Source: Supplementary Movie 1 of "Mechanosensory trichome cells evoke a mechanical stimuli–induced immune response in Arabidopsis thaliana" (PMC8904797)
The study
The authors apply falling water droplets or gentle brushing to rosette leaves of Arabidopsis thaliana and test how the leaf responds, using gene expression, calcium imaging and infection assays.

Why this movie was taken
It is the whole-leaf view of calcium after touch. The plant is wild-type Col-0, about 4 weeks old, carrying 35Spro:GCaMP3, a GFP-based reporter of cytosolic calcium (green, brighter when calcium rises). The adaxial (upper) side of the leaf was gently brushed; the exact moment of brushing relative to the clock is not stated. The leaf surface bears trichomes, hair-like cells that project outward from the epidermis. Single panel, fluorescence stereomicroscope with a 1x objective. The printed clock runs from 0.00 to 4.92 min over 282 frames, so roughly 1 s per frame. Scale bar 1 mm.

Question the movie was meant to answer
Does cytosolic calcium change in the leaf after its surface is brushed, and if so when, where, and with what spatial pattern over time?

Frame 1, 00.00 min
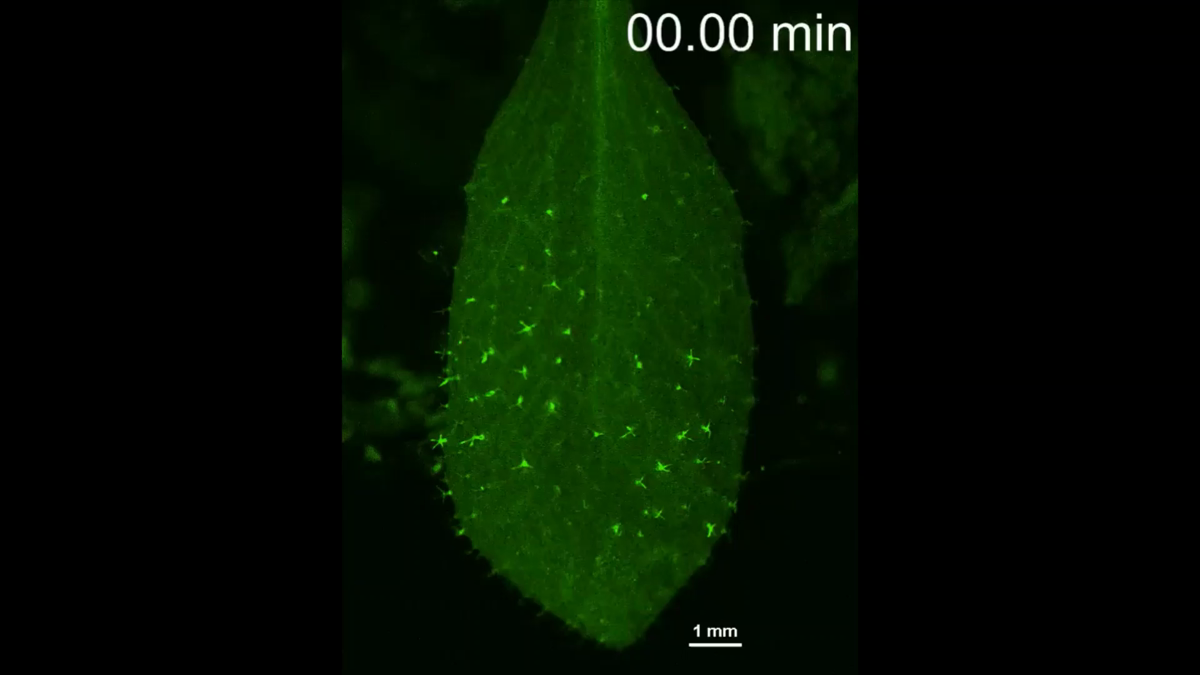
This is a rosette leaf of Arabidopsis that senses touch through its upper epidermis, a sheet of pavement cells from which trichomes project. Each trichome is a single large branched cell seated in a ring of smaller skirt cells, so its stalk can act as a lever that passes force to its base. Plant cells normally keep cytosolic calcium near 100 nM, with far more in the wall and vacuole. In other work, mechanical stress opens calcium channels, and the brief influx is read by calmodulin and calcium-dependent kinases before pumps restore rest. GCaMP3 brightens when calcium binds its calmodulin domain, so the brushed leaf can show which cells respond and whether the signal spreads.

At present the blade is mostly quiet: the epidermis gives a low, even signal, the midrib is only slightly brighter toward the petiole, and no patch or wave surrounds any trichome. Scattered trichomes stand out, mainly in the middle and distal blade, while others are faint. These may already have raised calcium after being bent, but they could also look bright from reporter abundance, thick cytoplasm or wall autofluorescence. Because the time of brushing is unknown, one frame cannot separate these; a later rise or fall in the same cells would.

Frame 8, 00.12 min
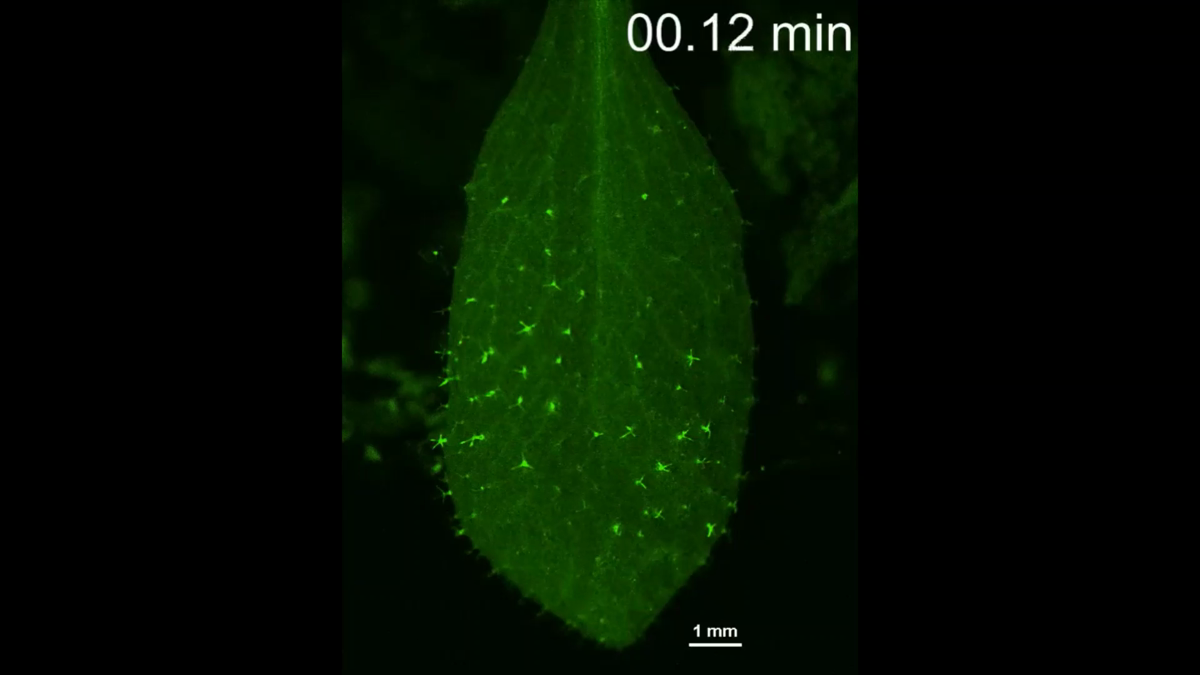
The leaf stays at rest over these roughly 7 seconds. The same trichomes remain bright at about the same level, the skirt and pavement cells around them stay low, and no signal spreads from any trichome base. The vein network looks marginally clearer, but that is too slight to read as calcium rising in the vasculature.

In other plant cells, touch-evoked cytosolic calcium usually climbs within seconds and then falls over tens of seconds as pumps clear it. A trichome caught in such a transient would probably have begun to change by now, so this steadiness makes it more likely that the bright trichomes show a standing signal, from reporter abundance, cell geometry or wall autofluorescence, though a sustained calcium rise is not excluded. The trichomes also keep their positions and orientations, so nothing visibly bends them here. Most simply, this is the leaf's baseline before brushing.

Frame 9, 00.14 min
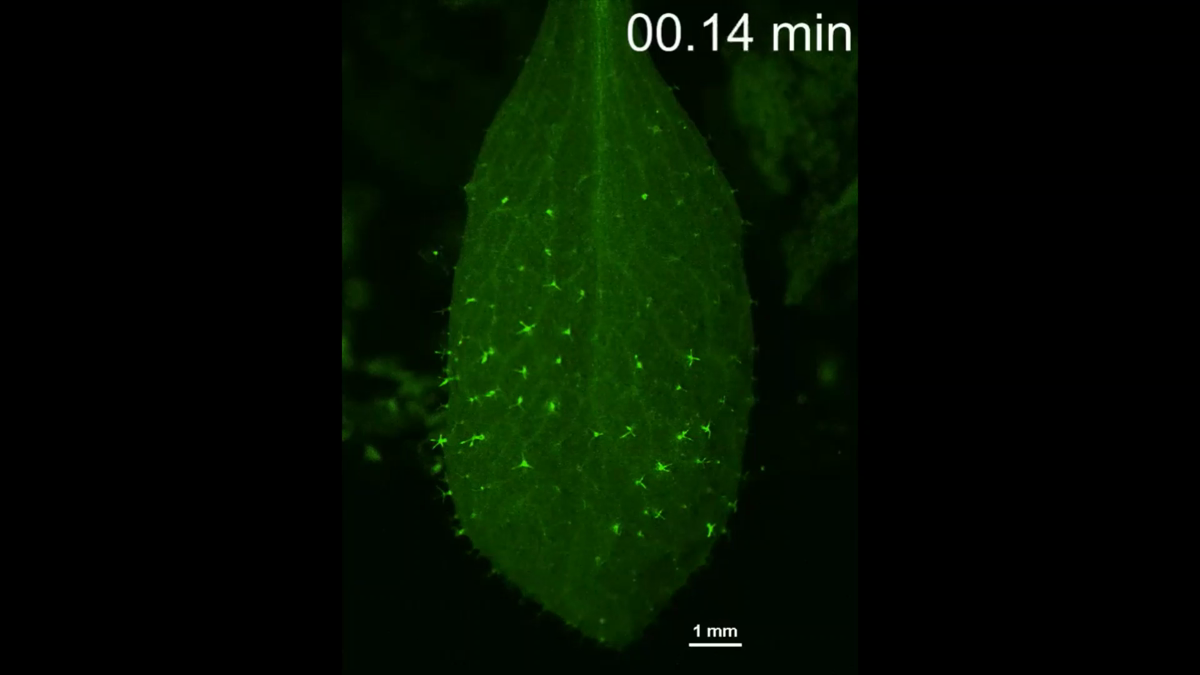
The leaf still shows no calcium response one second later. The same trichomes keep their brightness and posture, and their skirt cells, the neighbouring pavement cells and the veins show no rise.

The one difference is at the distal end, where roughly the last 1.5 to 2 mm of the blade and part of one margin dim by up to a third in a single step and the fine surface speckle fades. This is unlikely to be falling calcium: resting cytosol gives GCaMP3 little room to drop, pumps would not act across so many cells at once within a second, and touch should raise calcium. It is also a poor sign of contact, because the brightest trichomes in the dimmed area lose only about 5 percent, nothing moves and no object is seen. An image effect is the most likely explanation, so overall brightness at the tip is a weak guide to calcium there; local rises around individual trichomes would be safer evidence.

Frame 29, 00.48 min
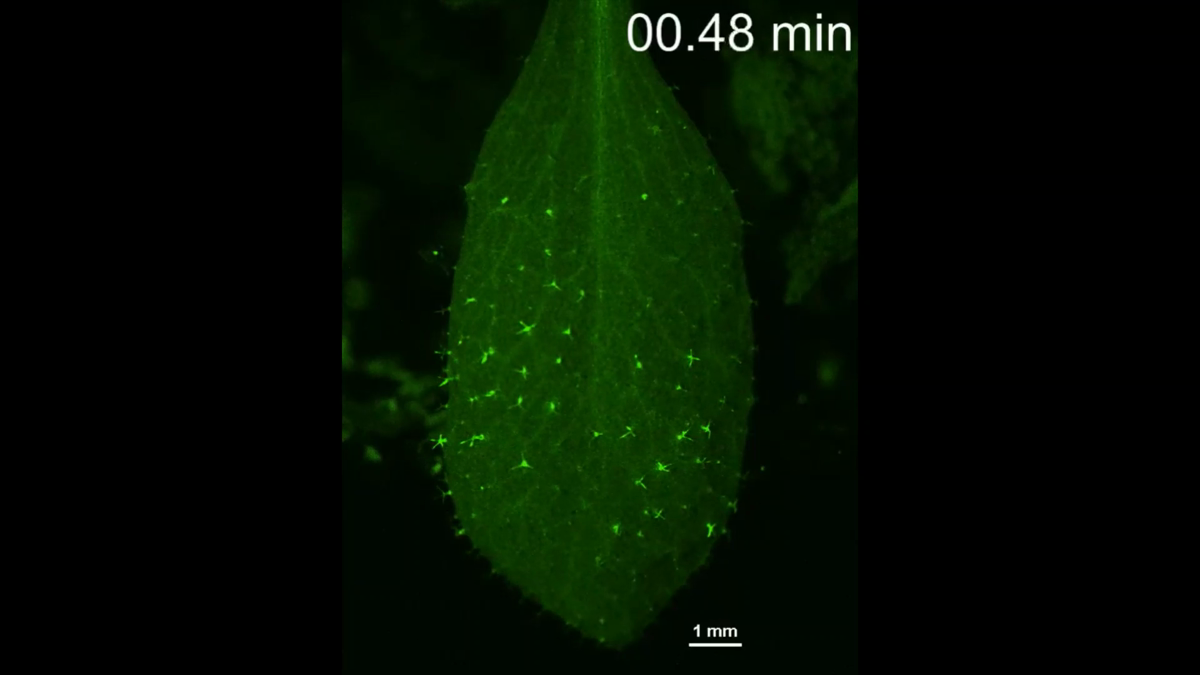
The leaf remains at rest for another 20 seconds or so. Pavement cells, skirt cells and veins hold their low signal, and the bright trichomes keep both their brightness and their posture, so no cell here shows a touch-evoked calcium rise. The small changes in fine surface speckle are no larger than frame-to-frame flicker.

The trichome signal has now held for nearly half a minute, longer than the rise and early decay of a typical touch transient in other plant cells. That strengthens the reading that it is a standing signal from reporter abundance, cell geometry or wall autofluorescence, although it does not measure their resting calcium. The steadiness also suggests that imaging alone is not triggering calcium entry, which makes this a useful baseline.

The distal end stays at its dimmer level, with no contact, trichome movement or calcium rise there, so nothing suggests that the tip has been touched.

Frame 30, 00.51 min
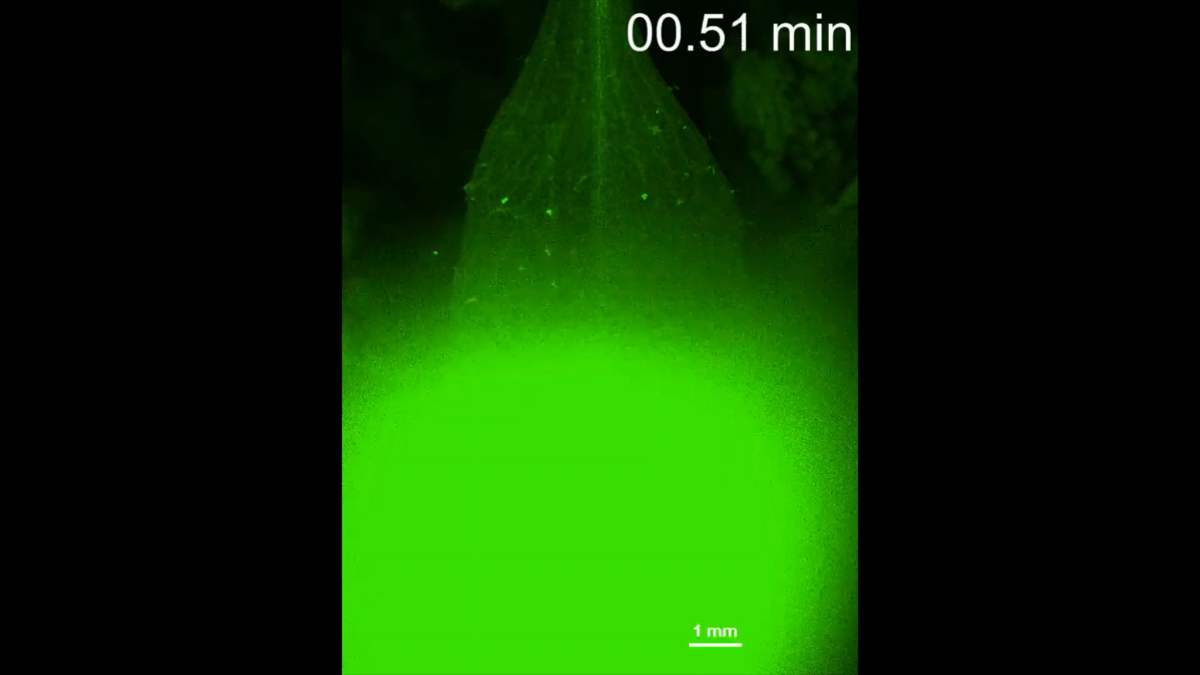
The leaf is probably being brushed now, which would make this the start of mechanical loading, but the frame does not yet show a calcium response. Within about two seconds the distal half of the blade vanishes under a saturated glow that runs past both leaf margins into empty background. GCaMP3 exists only in the plant's cells, so calcium cannot explain light beyond the leaf edge; an out-of-focus object held above the blade, most likely the brush or the hand holding it, is reflecting or fluorescing.

The cells beneath are hidden, so neither trichome bending nor the first calcium entry can be read there. The uncovered base toward the petiole keeps its resting pattern, with the same few bright trichomes and midrib and no wave entering from the distal side. If the covered cells were touched, their channels may already be opening. The test comes when the object lifts: trichomes, skirt cells and pavement cells can then be compared with the steady baseline of the first half minute.

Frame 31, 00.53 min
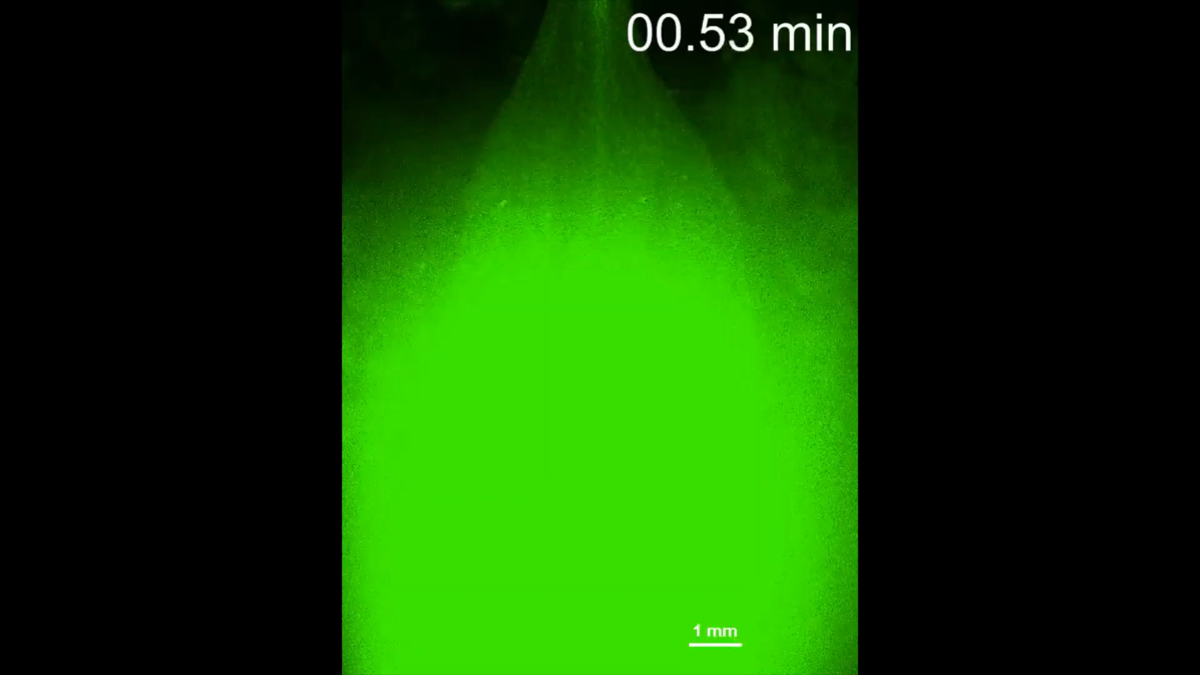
The leaf is probably still being brushed, with the object now over more of the blade toward the petiole, but its calcium response cannot be read yet. The saturated glow advances about 2 mm toward the petiole in roughly one second. A calcium signal passing from cell to cell would stay within the tissue, and in other Arabidopsis work even fast wound-induced waves along veins usually travel at about 1 mm/s or less. This front is faster and again spills past both margins, so most of it is light from the object. The blade does look brighter than the haze beside it, but resting reporter or scattered light could add that, so a calcium rise underneath is neither shown nor excluded.

Two bright trichomes near the base remain faintly visible at almost the same positions, and the basal margins hold their outline, so any load has not visibly displaced this part of the leaf. Their lower contrast reflects the haze, not falling calcium.

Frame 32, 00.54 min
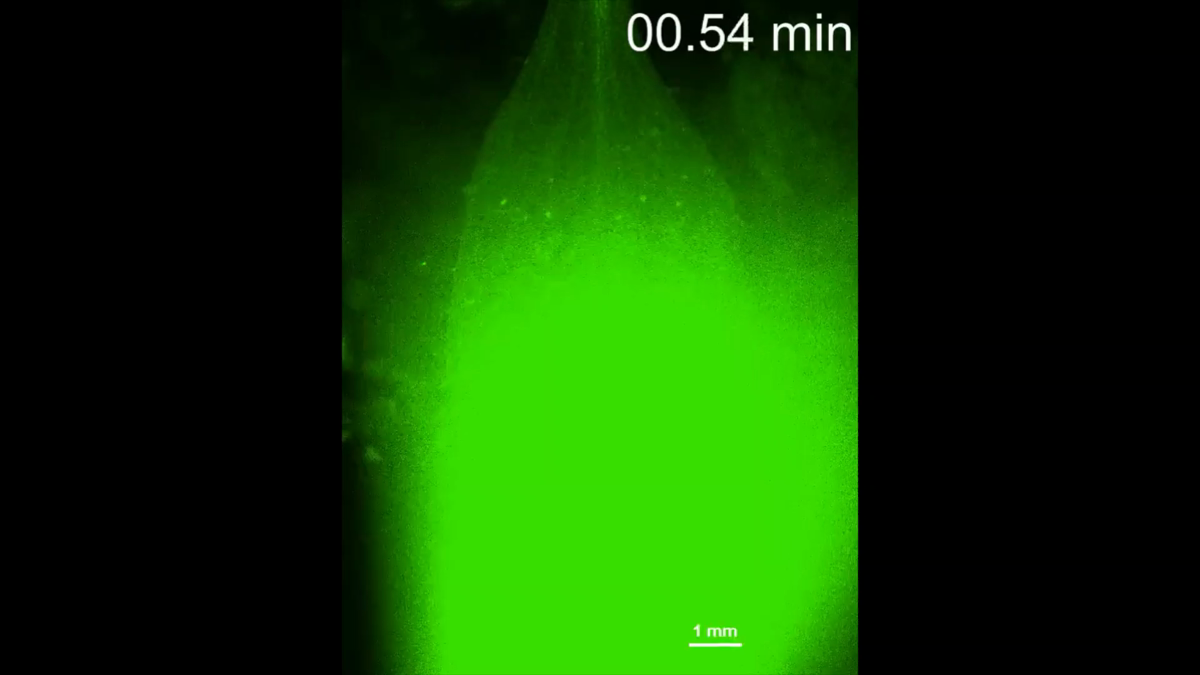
The leaf is probably still under the brush, and its calcium response remains hidden across most of the blade. Within about a second the glow pulls back by 1 mm or more from the background beside one margin, yet still spills past the opposite one. Pumps usually take tens of seconds to clear a touch transient, and no reporter lies in empty background, so this retreat is the object moving, not calcium falling.

Along the cleared side, the saturated area now roughly follows the leaf margin, so the blade itself is contributing light. That could be a calcium rise, but resting GCaMP3 under the remaining haze would also saturate.

At the base, several trichomes reappear as sharp points, and those that could be followed have barely moved. Their return reflects thinner haze rather than new calcium entry. The midrib near the petiole shows no clear rise, so no signal has visibly reached this end of the leaf.

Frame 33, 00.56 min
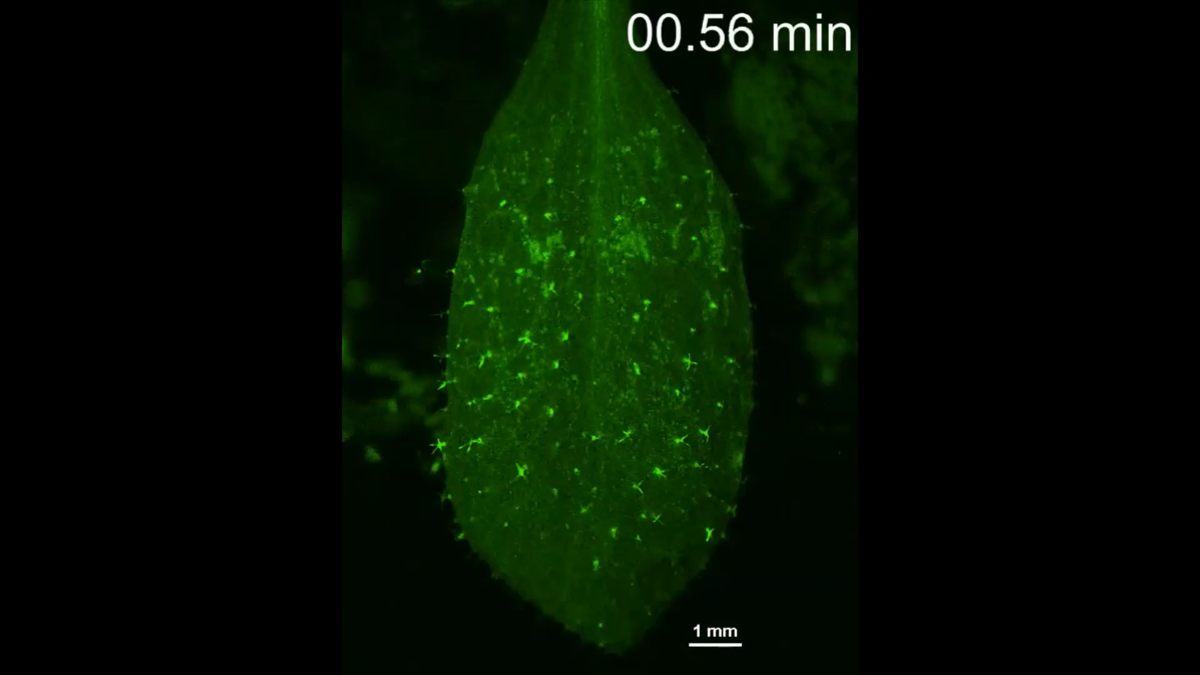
The leaf now shows its first probable calcium response to brushing: as the object lifts, groups of surface cells in the basal third of the blade are bright where the resting epidermis was low and even. Irregular patches roughly 0.5 to 1 mm across flank the midrib, with another near one margin and smaller spots between, while much of the distal blade stays low. This appears within about three seconds of the object first covering the leaf, fast enough for calcium entry through mechanically gated channels in the cells touched. The separate patches, with no continuous front, suggest uneven local contact rather than a signal spreading from one source.

Trichomes respond too. Several that were faint at rest are now bright at their position, which a standing signal cannot explain. At least two branched trichomes left of the midrib have swung to a new posture, displaced by about 0.1 mm, so the brush did bend them. Where trichomes were already bright, any added rise stays uncertain. Pumps could not clear a blade-wide rise in one second, so the earlier glow was mainly the object. Disturbed surface material could also brighten patches; growth and decay over the next minute would favour calcium.

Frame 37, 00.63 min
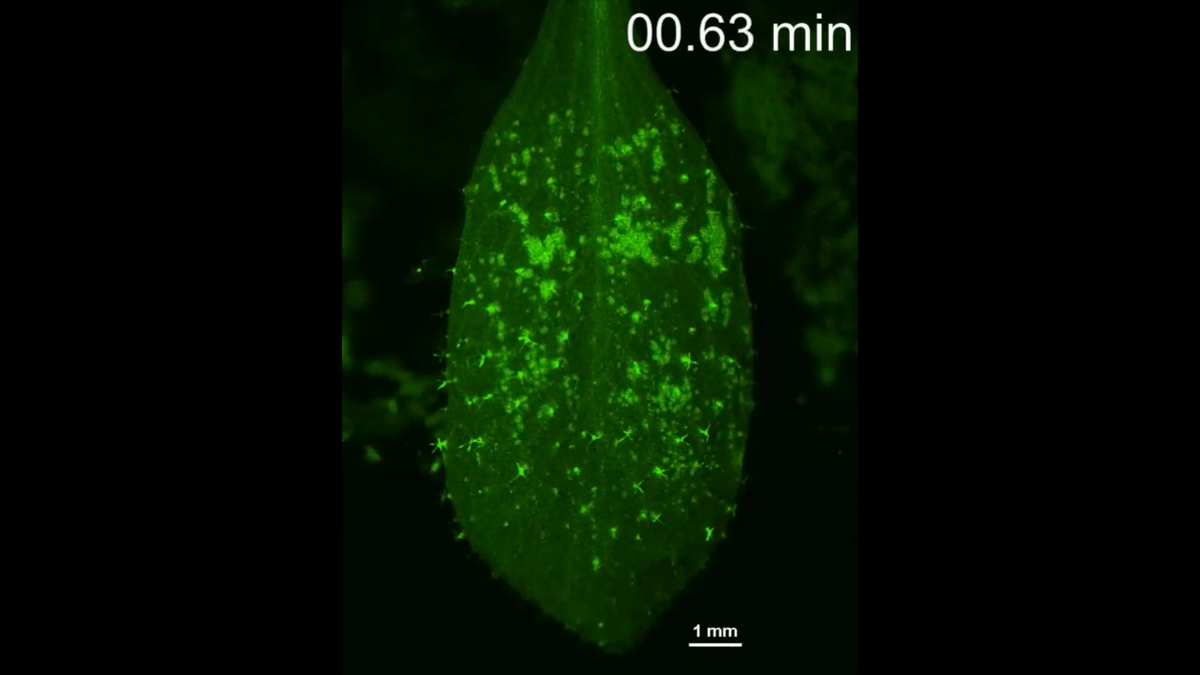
The leaf is now mounting a calcium response: cytosolic calcium keeps climbing in many cells after the object has left. The patches flanking the midrib and near the margin brighten steadily over about four seconds, mostly filling in place. My alternative of disturbed surface material is therefore unlikely. The continued rise probably combines ongoing channel opening, perhaps amplified by calcium release, with GCaMP3's own binding lag.

Through the basal and middle blade, small points enlarge into rounded or ring-like spots roughly 0.1 to 0.2 mm across, so calcium is probably reaching cells next to those first activated. Around one branched trichome left of the midrib, surrounding cells brighten until they nearly engulf its outline, as expected if its base passed on force or a signal. Other trichomes still have dark surroundings, and the large patches do not centre on single trichomes, so direct pressure on the blade may contribute.

The midrib and most of the distal blade show little change, which argues against vein-borne spread so far.

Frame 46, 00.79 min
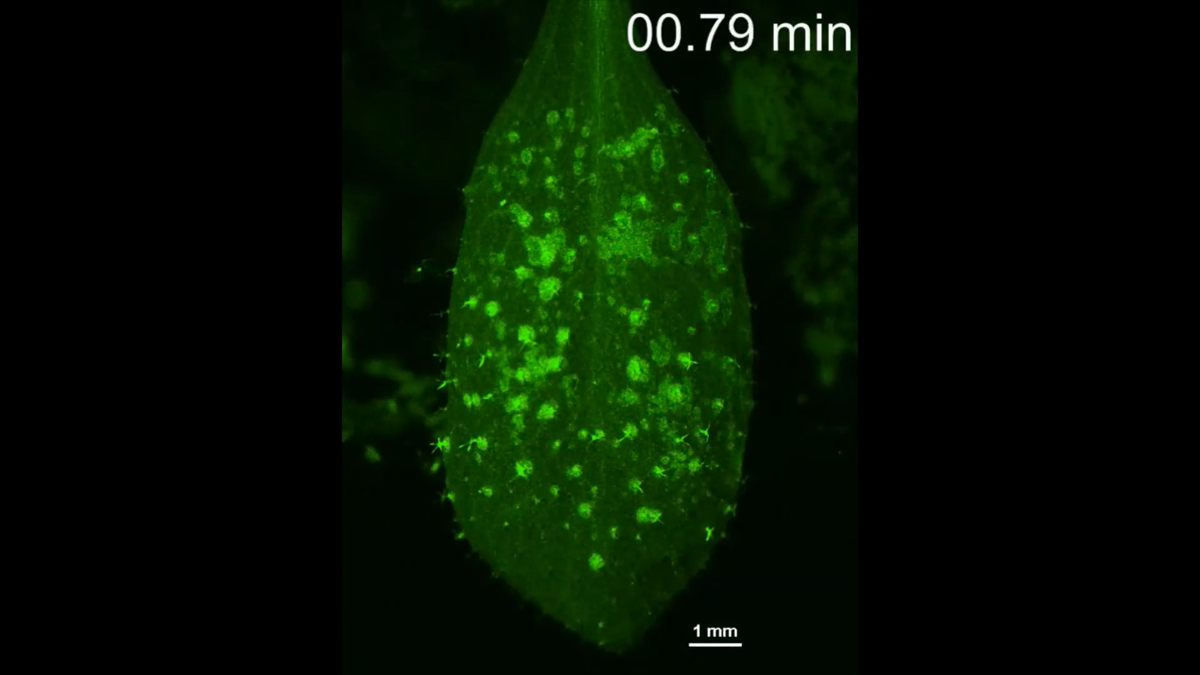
The leaf's calcium response is separating into two behaviours over about 10 seconds: calcium falls in the broad patches but spreads outward around many trichomes. The marginal patch and the one beside the midrib dim and turn grainy, so pumps are probably already outpacing entry in epidermal cells pressed directly by the object, sooner than I expected.

Meanwhile, small spots in the middle blade widen into rounded discs, the larger ones roughly 0.3 to 0.4 mm across, and isolated discs appear nearer the tip. Several surround a visible trichome, including the branched one noted earlier, now almost lost in its bright surroundings. Their edges advance at about 2 to 7 µm/s, typically 3 to 4, so the signal is probably relayed outward through skirt and pavement cells, perhaps by a small diffusing signal or calcium-triggered release. In other Arabidopsis work, waves around bent trichomes start near 12 µm/s and slow with time (PMC9586480), so the fastest stage may already be over. Some basal spots are now rings with dimmer centres, as expected if the first cells recover while outer cells activate.

Not every trichome has a disc, probably reflecting uneven bending. The midrib stays unchanged, so spread remains local.

